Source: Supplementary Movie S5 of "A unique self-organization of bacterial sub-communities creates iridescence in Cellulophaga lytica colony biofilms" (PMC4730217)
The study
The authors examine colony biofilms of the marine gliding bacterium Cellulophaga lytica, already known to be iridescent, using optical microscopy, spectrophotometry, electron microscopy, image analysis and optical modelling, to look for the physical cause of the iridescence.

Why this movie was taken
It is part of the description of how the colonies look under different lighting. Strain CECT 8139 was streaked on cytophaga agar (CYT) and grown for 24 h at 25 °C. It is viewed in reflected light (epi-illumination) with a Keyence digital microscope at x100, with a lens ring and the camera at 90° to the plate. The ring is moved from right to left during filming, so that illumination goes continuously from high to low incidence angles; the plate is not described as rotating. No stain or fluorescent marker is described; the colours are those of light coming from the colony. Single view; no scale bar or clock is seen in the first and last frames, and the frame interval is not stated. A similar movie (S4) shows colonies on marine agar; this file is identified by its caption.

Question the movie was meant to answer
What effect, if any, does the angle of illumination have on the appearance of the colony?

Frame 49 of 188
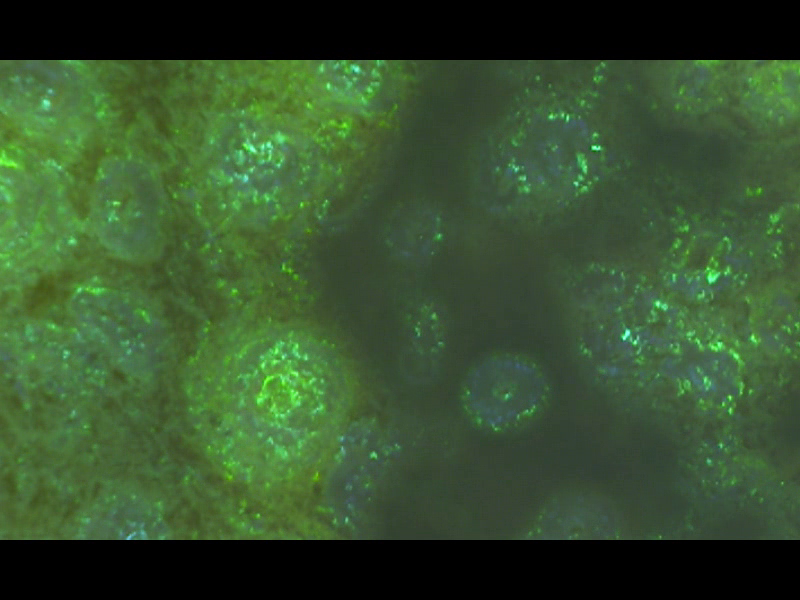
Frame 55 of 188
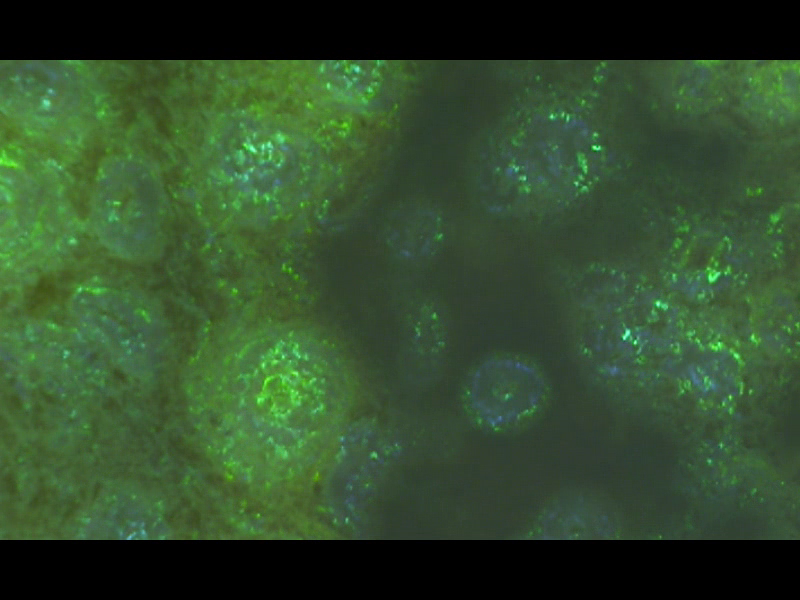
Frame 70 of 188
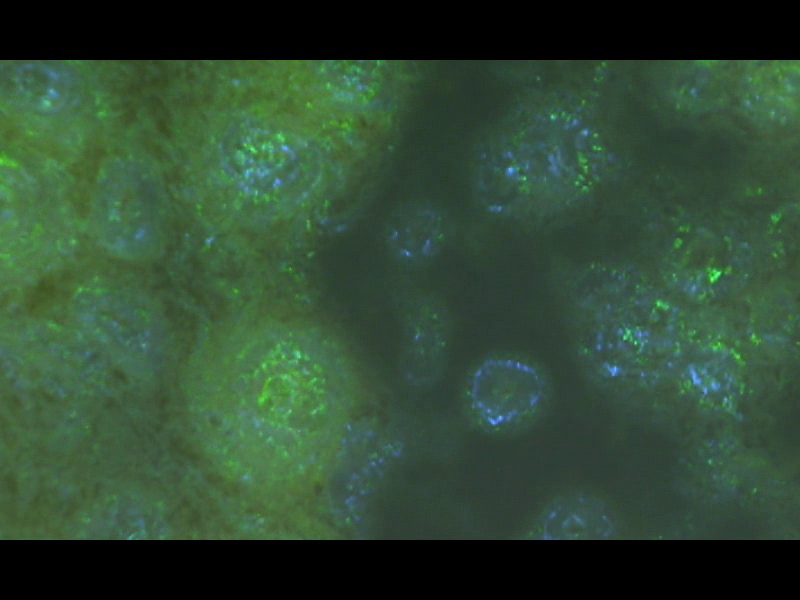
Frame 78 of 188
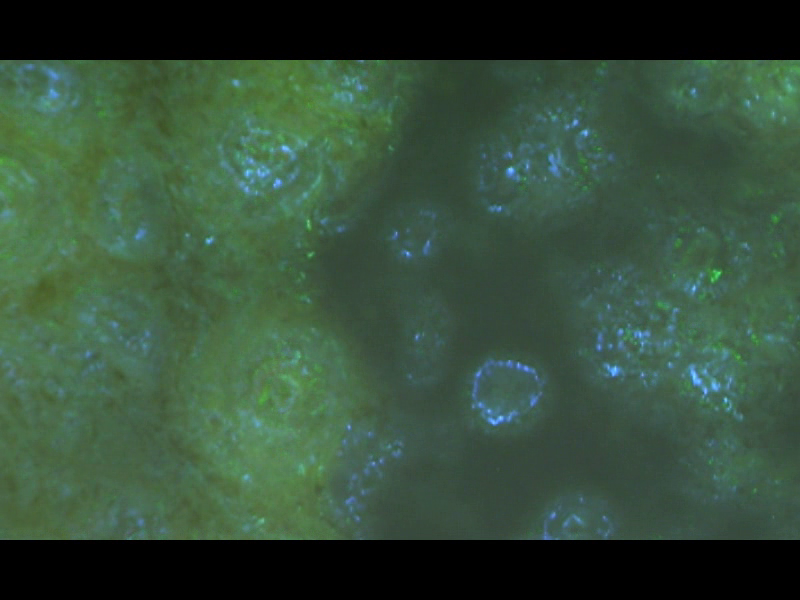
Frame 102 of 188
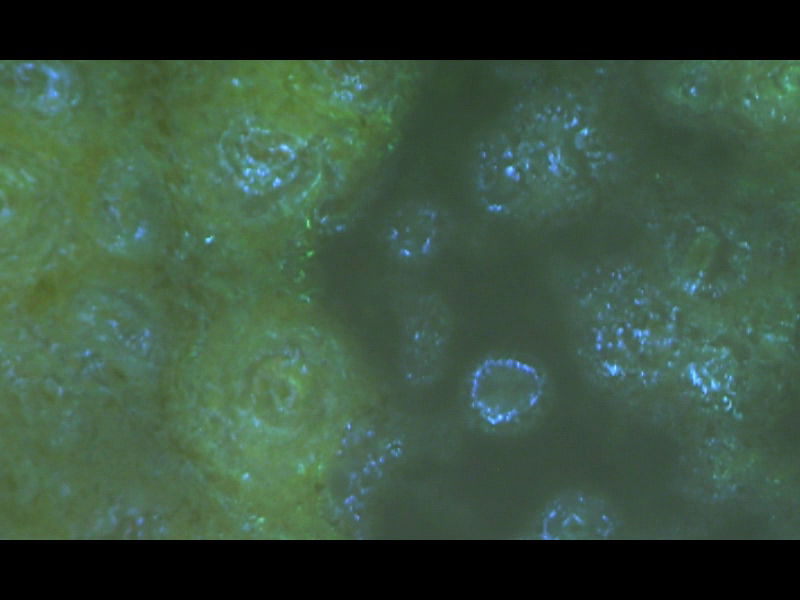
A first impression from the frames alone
Domains are exchanged instead of sliding in hue. Seen: patches bright at mid wavelengths dim in place while mostly different patches light at shorter wavelengths, with both sets visible together around frames 65-75. Established: a single grating-like or layered domain lit from a continuously changing angle can shift continuously in wavelength if it stays within its reflecting condition. Inference: each domain may accept only a narrow range of directions (fixed tilt and in-plane orientation), so the colony's colour change is a population switch among tilted domains. The less biological alternative is that the ring's light cross-fades from one effective direction to another. The two explanations have very different consequences for the structural model.

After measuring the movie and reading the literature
Colony speckles swap places as lighting changes
When the lamp ring over an iridescent bacterial colony is moved, most green speckles fade where they are and blue ones appear in other places (only 25 of 393 green speckles end up blue in place), but a simple fade between two lighting states gives the same count, and the likely cause, differently oriented patches of ordered cells, is already published.

Colonies of the gliding bacterium Cellulophaga lytica glitter because groups of cells pack into small crystals. When the lamp angle changes, does each patch change colour, or is one set of patches replaced by another?

First, what counts against a strong answer. The first reader's own refuting test, fitting intermediate frames as a mixture of the end states, largely succeeds: two components hold 95% of the fine structure. A simulated pure fade gives 28 of 393 speckles with rising blue ratio when half-faded, against 27 of 392 in the movie. So the middle frames, where green and blue coexist, do not show a population switch. The ring probably blends two lighting directions, and small angle steps were perhaps never presented.

The comparison of end states survives. Of 393 green speckles, 25 end up blue in the same place, fewer than the 42 (31-53) expected by chance; the same measurement finds 422 of 422 simulated recolourings. In the marine-agar scan, Movie S4, it is 11 of 291 against 53 (41-67). Drift is below one pixel. On the one isolated mound, a green dotted ring dims while a smaller blue ring lights inside it. Patches bright in one state therefore tend to be dark in the other: they are selective for lighting direction. Plate rotation in S2 agrees, with half the speckles lost by 17 degrees, though persistence partly recovers later, defocus and registration contribute, and 14 of 44 long tracks shift away from blue.

A pure fade is not quite the whole story. It leaves 27% of green fine structure unexplained at frame 70, and speckles go out over a wider span than it predicts, 15 frames against 5 in S5 and 34 against 14 in S4. In S4, agar glints fade in place, but later than the speckles. Staggered extinction could mean individual acceptance angles or uneven lighting; this is untested.

The paper prints this very field at three ring positions (Dataset S2), records speckles that appear or disappear, and models many domains of varied orientation. It does not say whether speckles are replaced or recoloured. The nearest later paper, PMC12376047, describes C. lytica domains that look dark because they send light elsewhere.

Seen: replacement between two states, in two movies. Untested: that each speckle is one tilted crystal, and that its acceptance is narrow. A collimated lamp stepped by known angles, with a spectrum per speckle, would settle both.

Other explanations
(1) Pure two-direction lamp cross-fade as the full account of the intermediate frames: about 20%. For: counts reproduced by simulation (27 of 392 real, 28 of 393 simulated), SVD, fixed S4 glints. Against: structured residual and wider stagger in both S4 and S5. It still needs patches bright in one state and dark in the other.
(2) Each patch slides continuously through hues: about 3% as the main behaviour in S5. Against: 25 of 393 blue in place, fewer than chance; detector finds 422 of 422 simulated slides. However, if the lamp blends two directions, intermediate angles were never presented, so sliding over small angle steps is untested. In S2, 14 of 44 long tracks lose blue fraction by >0.15; noisy, but it counts towards sliding.
(3) Drift, gliding, refocus, splice: under 3%; drift under 1 px and no abrupt frame jump.
(4) Mound surface slope rather than internal tilt selects the patches: not separable; concentric rings on 1 mound fit it. Dots as repeated images of lamp emitters: 18 and 18 dots but no clean common period, unproven.
(5) Lamp or camera colour change: explains part of the agar and lawn blue shift, not the change of place.

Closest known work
Nearest: PMC12376047 (opened, passages): C. lytica PlyA2 colonies are polycrystalline, domains about a hundred microns wide; dark areas are said to have a different local organisation that diffracts to angles not collected, and only rightly aligned domains show colour from above. Same selection idea; differs in strain and in concerning in-plane alignment at fixed lighting.
PMC4730217 (source, opened): same field, tilted-domain model; no per-speckle test of replacement against recolouring.
PMC7276552 (opened, passages): Flavobacterium IR1, wide range of domain tilts by goniometry over large areas; not per speckle.
PMC10425352 (opened, passages): C. lytica 7489 colour mosaics; defines iridescence here as angle-dependent intensity rather than wavelength, close to this reading.
PMC3531331 (opened, passages): earlier glitter-like iridescence; nothing on exchange in passages read.
LEFT AS NEW: only the per-speckle count of replacement against recolouring, in two movies.

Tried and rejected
Falling blue/green and the coexistence of both sets in middle frames as proof of a population switch: rejected, because a pure blend gives the same counts. Large drift between states: rejected. Raw-intensity weighted sums (R2 0.94 or more): not relied on, dominated by static background. Glint weight as a strict clock in S4: it lags and may be saturated. Lamp-emitter period of the mound ring: not found. Hue tracks under rotation: too noisy.

